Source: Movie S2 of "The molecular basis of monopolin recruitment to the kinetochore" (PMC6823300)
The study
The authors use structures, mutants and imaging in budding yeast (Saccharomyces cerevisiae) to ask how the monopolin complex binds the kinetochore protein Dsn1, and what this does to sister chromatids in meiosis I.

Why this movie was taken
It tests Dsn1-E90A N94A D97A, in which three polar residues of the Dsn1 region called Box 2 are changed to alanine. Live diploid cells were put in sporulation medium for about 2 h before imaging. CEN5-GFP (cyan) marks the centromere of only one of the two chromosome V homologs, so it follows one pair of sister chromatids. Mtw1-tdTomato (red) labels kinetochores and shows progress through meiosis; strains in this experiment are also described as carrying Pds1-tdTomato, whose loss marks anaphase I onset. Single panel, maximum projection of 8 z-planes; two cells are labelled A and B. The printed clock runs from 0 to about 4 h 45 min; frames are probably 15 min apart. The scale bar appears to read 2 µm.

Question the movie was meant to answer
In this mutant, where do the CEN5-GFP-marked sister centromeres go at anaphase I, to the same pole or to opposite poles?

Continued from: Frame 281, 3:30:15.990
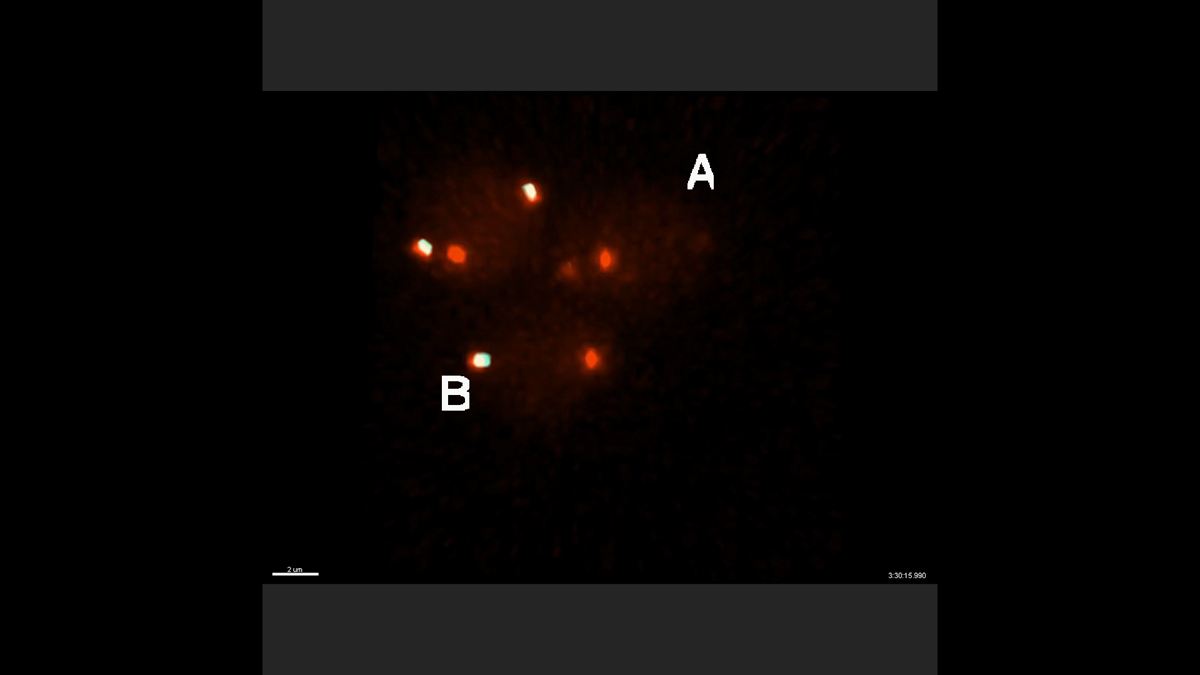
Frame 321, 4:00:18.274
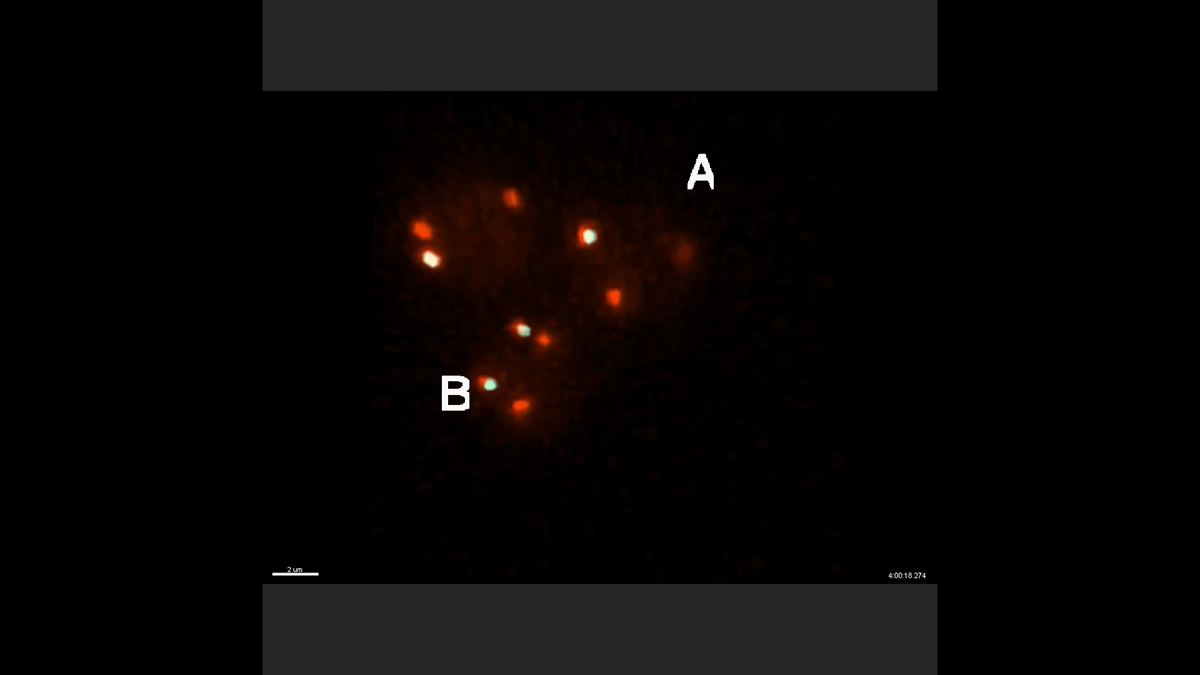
B has gone from anaphase I to anaphase II, and its marked sister centromeres have now separated. By 3:45 its Mtw1 clusters had relaxed from nearly 5 µm to about 2.3 µm apart, with CEN5-GFP drawn into two lobes, probably sisters under tension on a new spindle. By 4:00 four Mtw1 foci lie as two roughly parallel pairs, and one CEN5-GFP focus sits with one member of each pole-facing set, about 2.7 µm apart.

All three cells therefore kept these sisters together through meiosis I and parted them in meiosis II. In other work, cells without monopolin bi-orient sisters in meiosis I, and protected centromeric cohesin often keeps the split CEN5 foci within 2 µm of each other [PMC6426077, PMC6547162]. No such split pair appeared at anaphase I here: each cell had one compact focus. The tidy division of Mtw1 into two clusters says less, because bi-oriented cells of another Dsn1 mutant in this study also divide it in two. A partial defect could still escape three cells.

A again shows a CEN5-GFP focus with Mtw1, supporting the view that its chromosomes were out of focus, not lost. The unlabelled cell now shows only one of its two foci, probably for the same reason.

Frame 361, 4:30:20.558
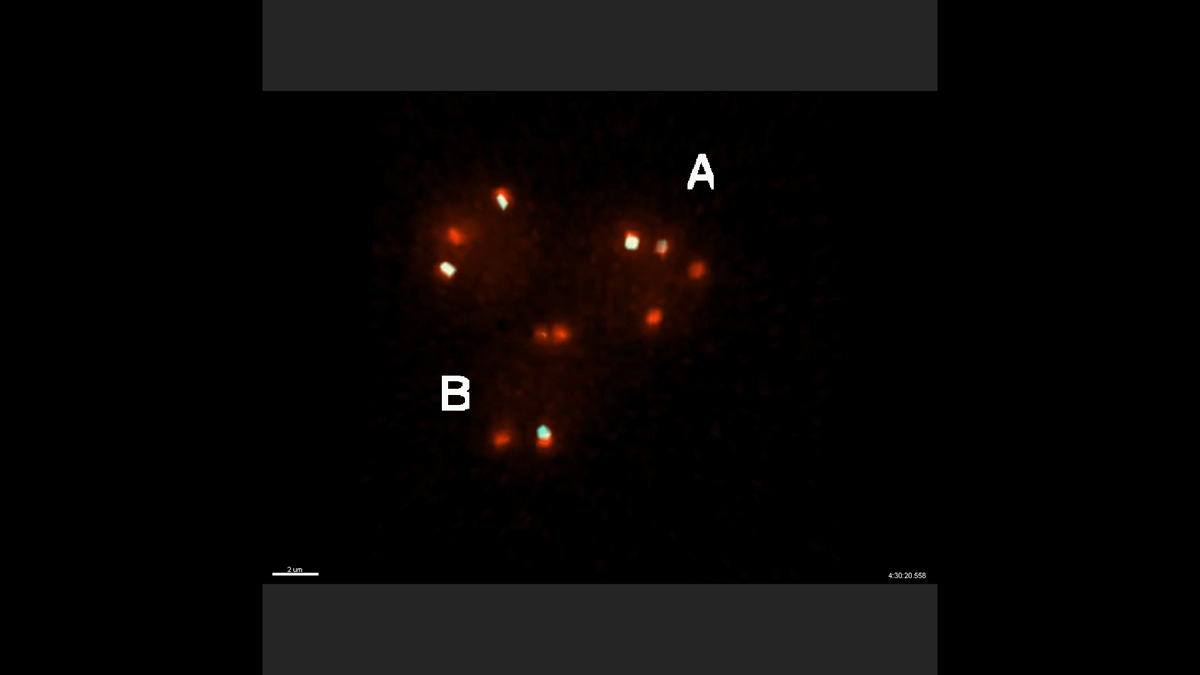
B has finished elongating its anaphase II spindles, carrying its separated CEN5 sisters fully apart. Its two sets of Mtw1 foci went from just under 3 µm to nearly 5 µm apart by 4:15 and then held. This fast stretch followed by a plateau fits spindle elongation once separase has cut centromeric cohesin. One CEN5-GFP focus is bright; its sister became undetectable at 4:15 and is now only a faint speck on the opposite set, about 4.3 µm away and probably near the edge of the imaged depth.

All four of A's meiotic products are visible again, two of them carrying CEN5-GFP, one weakly. The unlabelled cell has regained its second focus, first dimly at 4:15, and its sisters are about 3.8 µm apart. Both returns support focus drift over chromosome loss. A's marked sisters now appear only 1.3 µm apart, yet on separate Mtw1 masses, so the nuclei have probably rearranged or overlap in depth; they have not rejoined. Spore packaging may be under way, but no spore marker shows it.

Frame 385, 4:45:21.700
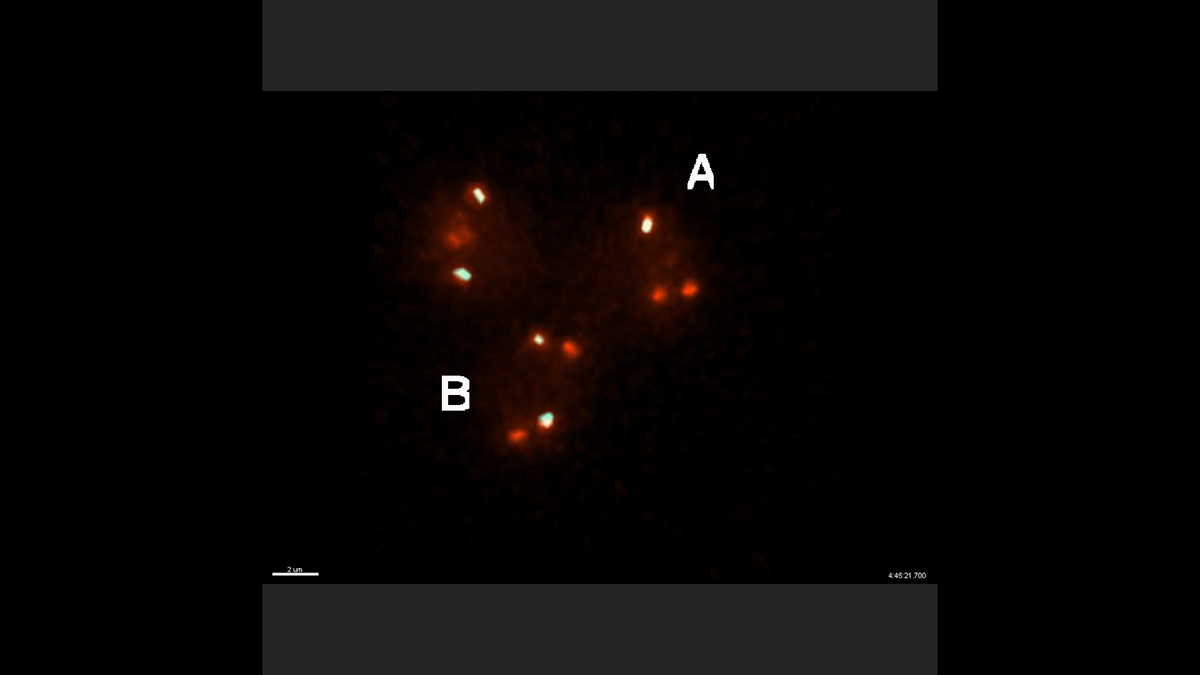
All three cells have finished both meiotic divisions, and their chromosome sets are settling as separate products. In B, CEN5-GFP is bright again on one Mtw1 focus of the set that carried only a faint speck at 4:30, about 3.5 µm from its sister. This confirms that the speck was the other sister, near the edge of the imaged depth. B's two sets have also drawn together, from about 4.8 to 3.9 µm, and the two foci of the set with the recovered sister have spread to about 1.4 µm apart, probably because the anaphase II spindles have disassembled and the nuclei can now shift.

The unlabelled cell's sisters remain about 3.5 µm apart, with its CEN5-free kinetochores blurred between them. A shows one CEN5-GFP focus, two clear CEN5-free Mtw1 masses and only faint signal where a fourth may lie; the marked sister is probably out of focus or overlapping, not lost.

In these cells, the Box 2 mutant sent CEN5 sisters to one pole in meiosis I and to different products in meiosis II. Monopolin therefore probably still works substantially, but detecting a partial defect needs many more cells and a wild-type comparison.

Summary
In meiosis I, monopolin binds Dsn1 and fuses sister kinetochores so that both attach to one pole. Separase then cuts arm cohesin, while protected centromeric cohesin holds sisters together until meiosis II. All three cells began in what looked like prophase I, with dispersed Mtw1 in one moving nucleus. Their kinetochores then became compact (A from 1:15), probably on a metaphase I spindle, and split into two clusters: A at 1:45, the unlabelled cell at 2:30, and B from 3:15, fully apart by 3:30. The surrounding tdTomato haze fell at each anaphase I, least in the unlabelled cell, and in A it rose again by 2:15–2:30 before falling at anaphase II. This fits Pds1 destruction and return if Pds1-tdTomato is present, although the movie's legend names only Mtw1-tdTomato. In each cell, CEN5-GFP stayed with one cluster. The clusters then drew closer, probably as the anaphase I spindle disassembled. Anaphase II separated the marked sisters by 2:45 in A, by 3:30 in the unlabelled cell (probably from 3:00, when it already had four Mtw1 masses), and by 4:00 in B. By 4:45 the chromosome sets had settled, although not every product was in focus.

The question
The CEN5 sisters went to the same pole in all three cells, and the movie's legend scores A and B the same way. The key frames are 1:45 (A), 2:30 (unlabelled cell) and 3:30 (B), each showing two Mtw1 clusters and one compact CEN5-GFP focus on only one of them. Two CEN5-GFP foci later appeared on different Mtw1 masses at 2:45, 3:30 and 4:00, confirming that the single foci had held both sisters. By contrast, in the companion movie of Dsn1-V104D F107D, the two cells scored as bi-oriented show a CEN5 focus on each of two Mtw1 clusters at the first division. The movie answers clearly for these cells, but only partly for the mutant. Sisters oriented at random would give three of three about one time in eight, and the movie was chosen as representative. Cells lacking both monopolin and Spo13 bi-orient sisters almost exclusively [PMC6426077], so complete loss of monopolin function is unlikely. Dsn1-E90A N94A D97A probably keeps substantial function; a partial defect needs counts beside wild type and monopolin-deficient cells.

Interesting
1. Paired CEN5-GFP foci about 1 µm apart appeared and re-merged during prophase I (unlabelled cell at 0:15 and 1:15, B at 0:45 and 1:45). Sister centromeres may part briefly, but one moving centromere caught more than once seems at least as likely: a prophase cell in the companion Dsn1-S109D S110D movie shows a focus with about three lobes, more than two marked sisters can make. Confidence is low. Fast imaging, or fixed wild-type and mutant cells, would separate these.

2. Anaphase I began over a spread of about 1.5–1.75 hours, yet anaphase II followed within roughly 30–60 minutes in each cell. Timing may vary mainly before commitment to division, perhaps at Ndt80 activation. Confidence is moderate for the pattern and low for the cause. Inducible Ndt80 in many cells should narrow the spread.

3. After anaphase I, the clusters fell from about 4.9–5.7 µm to 2.1–2.3 µm apart in every cell. Relaxation within one nucleus after spindle disassembly is probable, though tilting could shorten projected distances. Confidence is moderate. Tubulin, spindle-pole and nuclear-envelope markers, measured in three dimensions, would test it.

